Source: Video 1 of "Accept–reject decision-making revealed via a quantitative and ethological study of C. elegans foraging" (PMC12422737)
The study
The authors film individual C. elegans on agar carrying patches of E. coli OP50 of controlled density, track each animal's position and speed, and use quantitative models to ask what affects its behaviour when it meets a patch.

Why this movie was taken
It is an example raw recording of the basic assay. Four well-fed young adult hermaphrodites (wild-type N2), kept beforehand on a dense bacterial lawn, are placed in a circular arena 30 mm across, cut from clear plastic film; its edge is the large circle. Inside are 19 patches in an isometric grid, 6 mm centre to centre, each about 1.8 mm wide (about 0.5 µl of OP50 at OD600 ~10, grown about 1 h), roughly 20 times more dilute than the earlier lawn. Single panel, transmitted-light greyscale, no fluorescent marker. The patches are faint; the authors mapped them with a separate contrast video. The recording lasts about 1 h; clock (h:min:s) at top right. Scale bar 5 mm.

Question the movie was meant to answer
How do the worms move around the arena and in relation to the patches over the hour?

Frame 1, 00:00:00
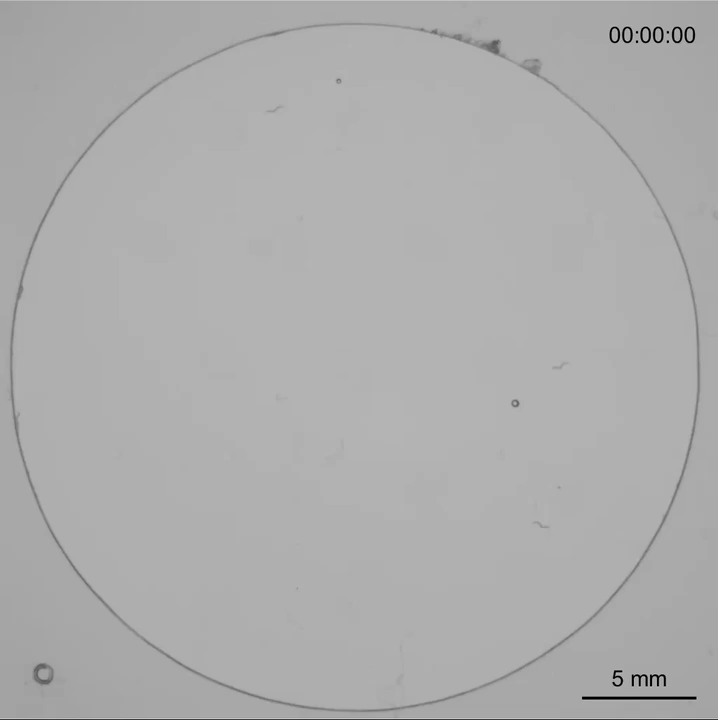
Each animal is a roughly 1 mm forager deciding, moment by moment, whether to keep searching or stop and feed. Alternating contractions of its dorsal and ventral body-wall muscles, driven by motor neurons, push it over agar on its side, while interneuron circuits switch it between forward runs, reversals and turns. In other work, chemosensory neurons in the head detect bacterial odours and solutes, dopaminergic mechanosensory neurons help slow the worm on a lawn, and serotonin from pharyngeal NSM neurons promotes dwelling once it ingests food. The pharynx pumps in and grinds the bacteria.

These worms are well fed and come from a lawn about twenty times denser, so the assay probes whether an animal with that satiety and recent experience accepts a dilute patch or crosses it and searches on.

At time zero all four worms start on bare agar between patches, so each must find food by crawling: one near the upper edge, two in the right half, and one pressed along the left film edge. The first three are about 2 to 3 mm from the nearest patch centre, roughly 1 to 2 mm from its rim, and the edge worm is farther away. The three on open agar hold shallow S-shaped bends, the posture of crawling, though one frame cannot give speed or direction. The dilute patches barely alter transmitted light, so their positions come from the regular grid and from faint discs.

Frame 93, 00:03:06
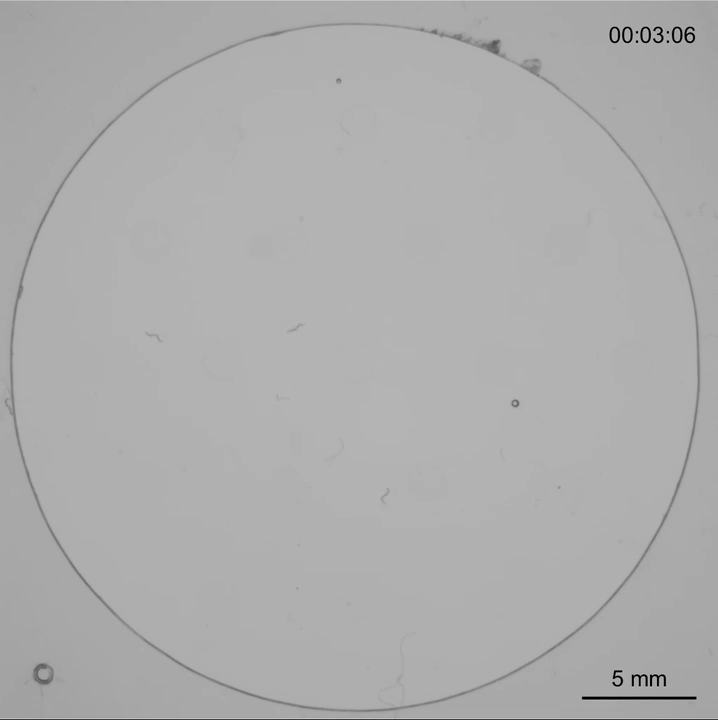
The worms are travelling rather than feeding in place. Three have left their starting positions in long forward runs: the animal that began near mid-right covered about 6 mm in 30 s, or 0.2 mm/s, which matches the roaming crawl known from other work. Forward command interneurons probably dominate, with occasional turns bending the paths. The worm from the upper edge runs nearly as fast but on a more winding route. The fourth worm shuttles up and down the left film edge and is now just outside it.

The runs already take them over food, and their responses differ. The mid-right starter crosses two patches, including the faint disc left of centre at about 2:00, in about 10 s each at 0.15 to 0.16 mm/s, close to its speed before and after. It either did not detect the bacteria or ignored them. The upper-edge worm also crosses two without slowing. The lower-right starter instead drops to about half its open-agar speed, near 0.07 mm/s, on three patches in the lower half, yet leaves each within 25 s. It probably senses the food without accepting it, perhaps because dilute bacteria do not trigger sustained dwelling after a dense lawn.

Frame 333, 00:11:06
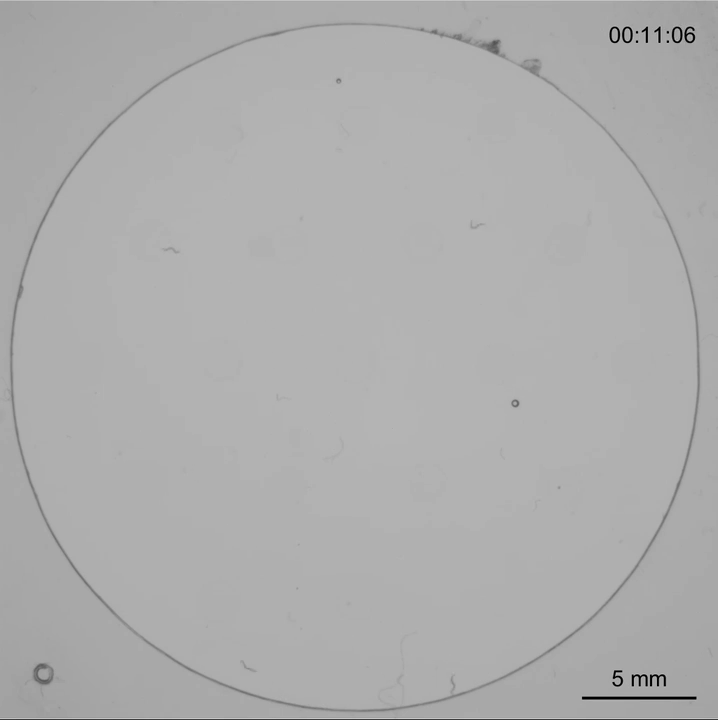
The worms are still searching, but most contacts with food now slow them: each animal touches patches and moves on, and none settles. One nearly stops on the bottom-row middle patch for about 50 s from 3:36. Another spends about 85 s on an upper patch left of the midline from 4:30, then about a minute crossing the central one from 7:42. Both then return to roaming. These are probably sampling stops: the worm detects the bacteria, tests them and declines, whereas several earlier crossings showed no slowing.

The animal that strayed outside the left film edge is back against it by about 4:30 and inside the arena by 7:06, so that excursion was not an escape. It then slows on the lower-left patch for about 35 s, and at 9:36 to 9:42 it coils tightly and comes out heading toward the arena centre. This is probably an omega turn, which reorients the next run.

At 9:42 another worm crosses an upper patch right of the midline in about 18 s. The worm that coiled has just reached the upper-left patch, too early to call. Since 8:24 two worms have stayed near the lower edge, where the film probably deflects their runs along the boundary.

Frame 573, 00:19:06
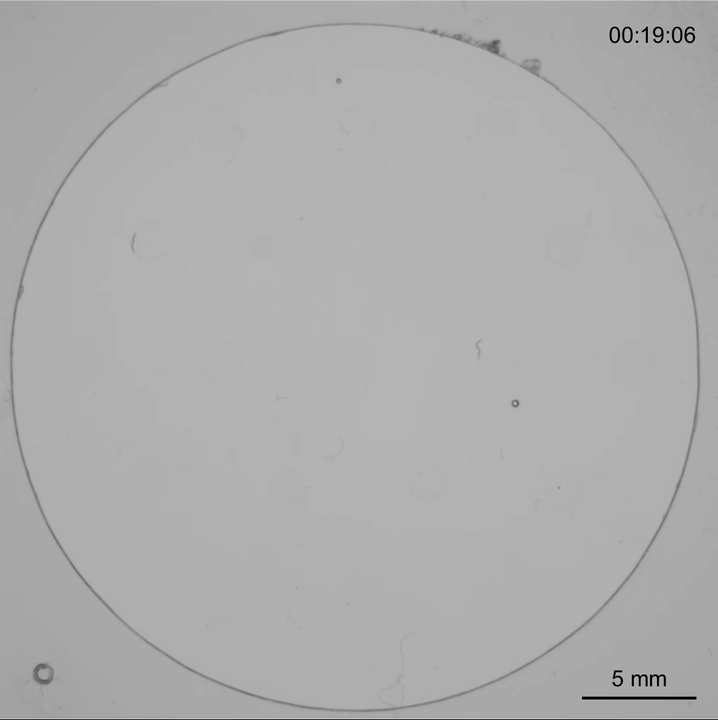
One worm has switched from roaming to dwelling, the first sustained patch stay in this recording. It came down from the upper-left film edge, reached the upper-left patch at about 15:45 and has not left since. It slowed from about 0.15 mm/s to a median near 0.01 mm/s, whereas roaming would have carried it over 30 mm. From 17:42 it has barely moved at the outer rim, its body relaxed into a shallow arc along it, where drying droplets often leave denser bacteria.

In other work, dopamine slows worms on food and serotonin sustains dwelling. Fading satiety, or fading memory of the dense lawn, may now favour accepting dilute food, but one stay cannot show that. Pharyngeal pumping is not resolvable, so resting remains possible.

This patch was visited before, at about 11:00, for only some 35 s. The visitor and another worm touched at the film edge near 15:00, so either could be the one now dwelling. A third animal has crossed patch after patch, slowing sharply on the top middle one at 13:48 and nearly stopping at the upper right one for about 40 s at 17:48. It has now reached the rim of the patch right of centre, too recently to call. The other two follow the film edge, one at the upper left and one along the right side, partly across it.

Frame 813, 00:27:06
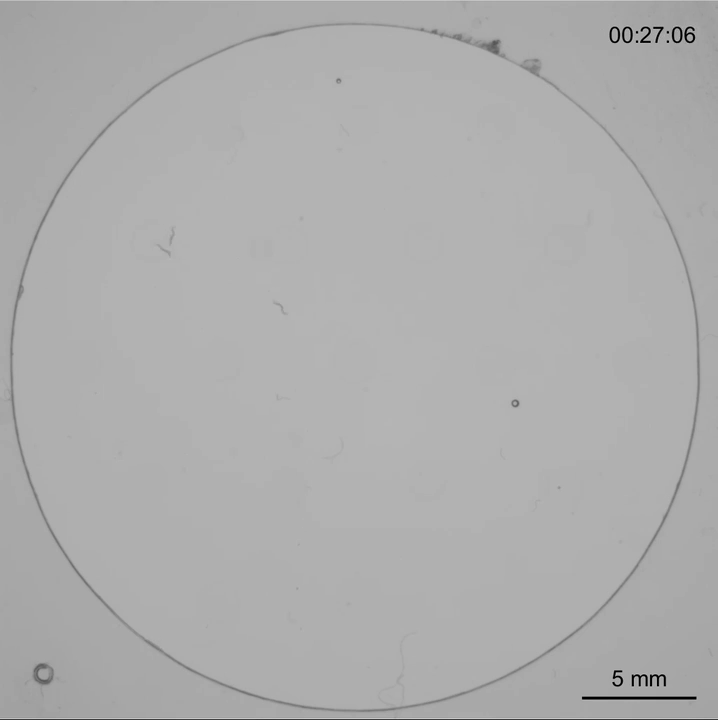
Sustained patch use is spreading, but a stay can still end. The worm on the upper-left patch is still dwelling but keeps creeping: over eight minutes it works along the rim from the outer side, under the bottom, to the inner side. That is roughly 2.5 mm, or about 5 µm/s, far below roaming speed. Slow progress weakens pure resting and suits grazing on a denser edge, where falling food cues probably trigger turns back.

A second worm, the one that had just reached the patch right of centre, dwelled there for about four and a half minutes, creeping from its outer rim to the underside, and left at about 23:45. It then brushed several upper patches, slowing on most but staying under 40 s each. Acceptance is therefore reversible in one animal. Within 20 s of its departure a different worm, arriving from the right film edge, slowed on the same patch and moved on after about 35 s. Two animals thus treated one patch differently, so the patch alone does not set the choice.

Now two worms share the upper-left patch's inner rim. The newcomer came from the upper-left film edge by a detour down the left side. N2 is a solitary strain (PMC5730589), so food probably drew both. The animal that left crosses open agar, and the fourth has run on to the lower film edge.

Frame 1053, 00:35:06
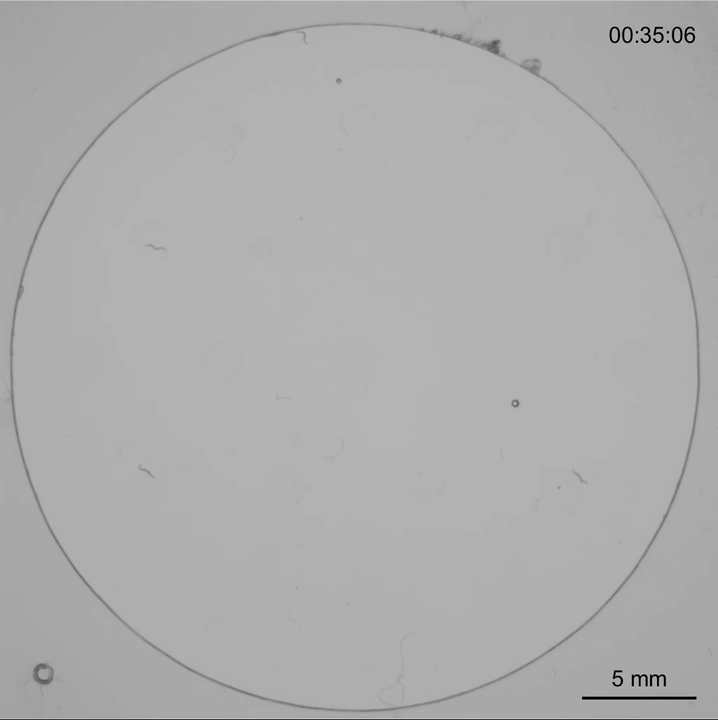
Most of the group is now exploiting patches: by 28:24 three of the four worms are on food. One ran in from the lower film edge at about 0.25 mm/s, met the lower-left patch at 28:00 and dropped to about 0.02 mm/s within half a minute. It has stayed within about 0.8 mm for seven minutes, mostly inside the patch, so dwelling is no longer confined to one favoured patch. So sharp a drop on contact suggests food detection rather than gradual tiring.

The two worms sharing the upper-left patch keep turning and crossing it, its interior as well as the rim my earlier notes emphasised. This local movement argues against both simply resting. At 33:48 one leaves, crosses the patch above without stopping and reaches the top film edge by now. The pair overlapped too often to say whether the first resident or the newcomer left.

The remaining animal slows briefly on two patches, the second of them central, then from 29:18 to 30:48 paces back and forth over the upper rim of the lower-right patch without staying. It runs to the film edge, turns, and is back at that patch by 33:00, where it has barely shifted since. Taking a patch it had just left suggests a changing internal threshold, perhaps from waning satiety or fading lawn memory, though chance remains possible.

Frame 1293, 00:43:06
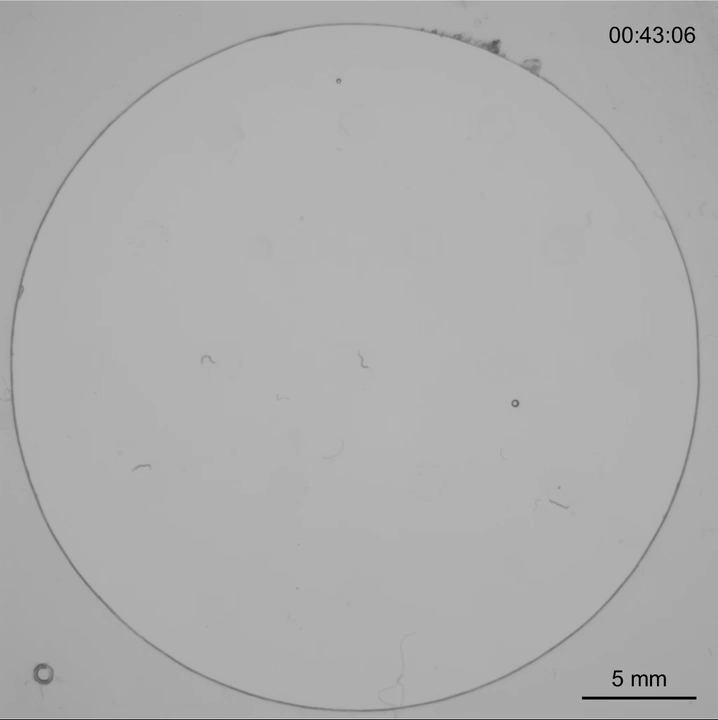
All four worms are now on or at patches, with three dwelling and one only visiting. The lower-left animal has stayed about 15 minutes. The lower-right one has worked from the outer rim to the inner side and below, so it is probably grazing.

The worm from the top edge did not take the first food it met. It slowed to about half its running speed on the top middle patch at 35:30 but crossed it in under half a minute, then ran on, bent sharply at about 37:00 and reached the central patch by 37:24. It has since stayed within about 1 mm, near 0.02 mm/s. Sampling one patch and accepting another two minutes later looks like a choice made afresh at each contact, with chance or patch quality adding to any change of state.

The remaining upper-left worm left its patch at about 39:25, turned tightly just outside, brushed the rim again and then searched over more than 20 mm of track. It crossed the patch left of centre without slowing at 41:42, looped below it and is back at its rim, too recently to call dwelling. Faint streaks in the abandoned patch are probably crawl tracks. Local depletion may have prompted leaving, though in other work leaving also arises probabilistically from the roaming state (PMC10752585).

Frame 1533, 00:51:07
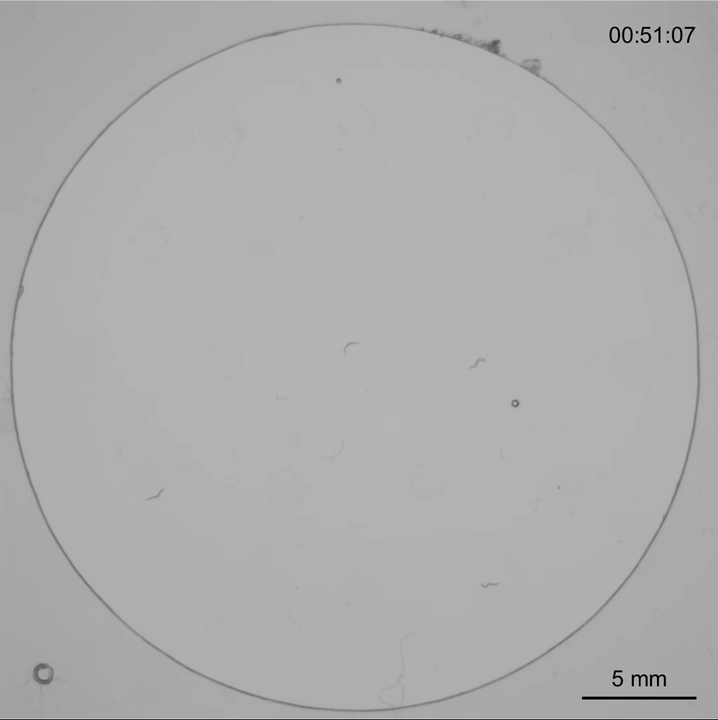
The group now mixes long stays with quick patch switching, so accepting dilute food has not abolished roaming. The lower-left worm has been on its patch for about 23 minutes, grazing from the upper rim round the inner side to the bottom, barely over 1 mm in eight minutes. The central animal has stayed almost 14 minutes within roughly 1 mm, repeatedly bending sharply, probably turning back at the upper edge.

The worm left of centre had gone by 43:18, so that stop was brief. It then roamed for six and a half minutes along some 60 mm of track, crossing the far-left patch at 44:00 and the lower-left outermost one at 47:06 in about 20 s each. It reached the lower-right outermost patch at 49:48 and has been there just over a minute, too recently to call dwelling.

The lower-right worm crossed its patch interior, left after about 14 minutes and reached the patch right of centre at 48:12, where it remains. This is the same animal that dwelled there earlier and left at about 23:45. It has come back to food it once abandoned, so exhausted food probably did not drive that departure; a spontaneous switch to roaming is simpler, though regrowth is possible. Animals, and one animal at different times, seem to differ in search state, though chance encounters contribute.

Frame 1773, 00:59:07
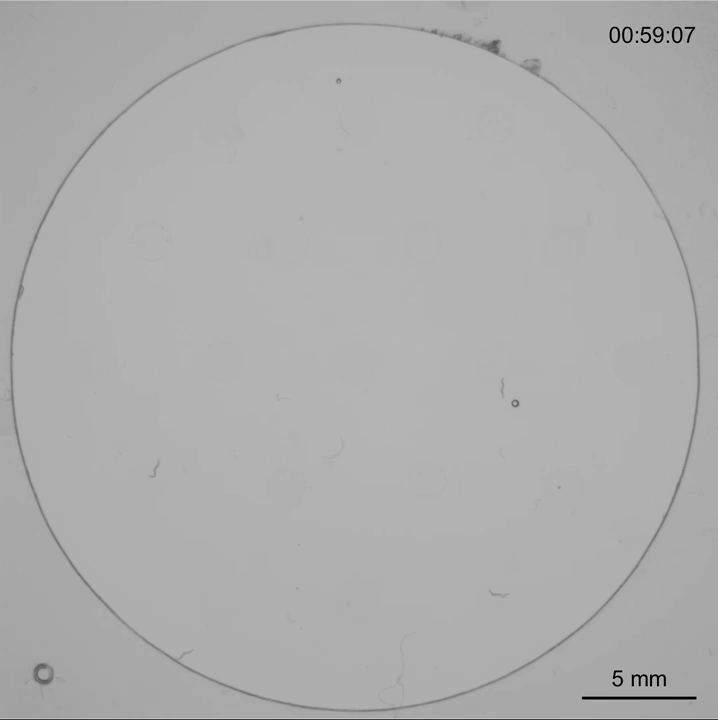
Three worms keep grazing while one reverts to roaming, so patch acceptance stays reversible to the end of the hour. The lower-left animal has now stayed about 31 minutes, moving from the bottom rim into the interior. The worm on the lower-right outermost patch, too recent to call before, has circled it within about 1 mm at 0.02 mm/s for nine minutes: it is dwelling.

The worm right of centre works under its patch, bends into a tight coil just outside the rim at 56:25, then lies with one end back at the rim. It probably sensed falling food cues and turned back, the behaviour I inferred earlier.

The central worm left at about 54:45 after some 17 minutes. For the next three minutes it turned repeatedly, once into a tight coil, between its old patch and the one left of centre, which suits local search after losing food. It slowed at that second patch for about 30 s from 57:00 but did not stay. It then straightened into a run of over 11 mm in 72 s (about 0.16 mm/s net) to the lower-left film edge. Local depletion or a spontaneous switch to roaming would both explain the departure; passing up the neighbouring patch leans slightly toward a switch of state.

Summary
Each worm alternates between roaming, driven by undulating body-wall muscle, and dwelling, when it slows and turns back to stay on food. In other work, dopamine slows worms on bacteria and serotonin sustains dwelling. For about 16 minutes these well-fed animals mostly roamed, one covering 6 mm in 30 s. They met patches about twenty times, yet no contact lasted 90 s. Some early crossings showed no slowing (one at 2:00), while others were sampling stops (3:36, 4:30). The first lasting stay began at about 15:45 at the upper-left patch and the second at 19:06 right of centre; by 28:24 three of four were on food. Later stays ranged from a brief stop left of centre to about 31 minutes on the lower-left patch. Dwelling worms crept and turned within about 1 mm, near 0.02 mm/s, which suits grazing. Acceptance stayed reversible: the central worm left after about 17 minutes and was at the film edge at 59:07. Waning satiety or fading memory of the dense lawn could explain the shift.

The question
The movie answers this well for movement and not for cause. The worms first cross the arena and often follow its edge, passing over or sampling patches. They then increasingly stay: the share of time on or within about 0.35 mm of a patch is 23% and 13% in the first two eight-minute periods, 45% and 62% in the next two, and about 80 to 90% from 32 minutes on. Even late, animals pass over some patches, switch between others and revert to roaming (59:07). The cause is open: four worms in one arena, without a food-free or dense-patch control, cannot separate changed internal state from chance encounters or bacterial growth. Which worm is which is uncertain after two close contacts (film edge near 15:00, upper-left patch 27:06 to 33:48), and feeding itself is not resolvable.

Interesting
1. Two stays hugged the patch rim (upper left, 16:24 to 27:06; right of centre, 19:06 to 23:42), but the longest, at the lower left, was mostly inside the patch. A 1 mm worm on a 1.8 mm patch is often near the rim by chance, so rim preference holds for some stays only. Worms may graze denser rim bacteria or turn back when food cues fall. Fluorescent OP50 would map density, and evenly spread patches and sensory mutants would separate the two explanations.

2. Two worms shared the upper-left patch from 27:06 until 33:48 while other patches were empty. Nearby arrival from the film edge, better food or social cues could explain it, and one case makes chance likely. Comparing single with grouped worms, and ascaroside-deficient *daf-22* animals, would test social cues.

3. The same worm dwelled on the patch right of centre, left at about 23:45, spent about 14 minutes at the lower-right patch and returned to dwell at the first from 48:12. Exhausted food therefore probably did not drive the first departure, though regrowth is possible; spontaneous switching could. A second worm crossed that patch within a minute of the departure without staying. I am fairly sure of the identity and moderately sure of the reading; non-growing bacteria, with calcium imaging of NSM, would test this.

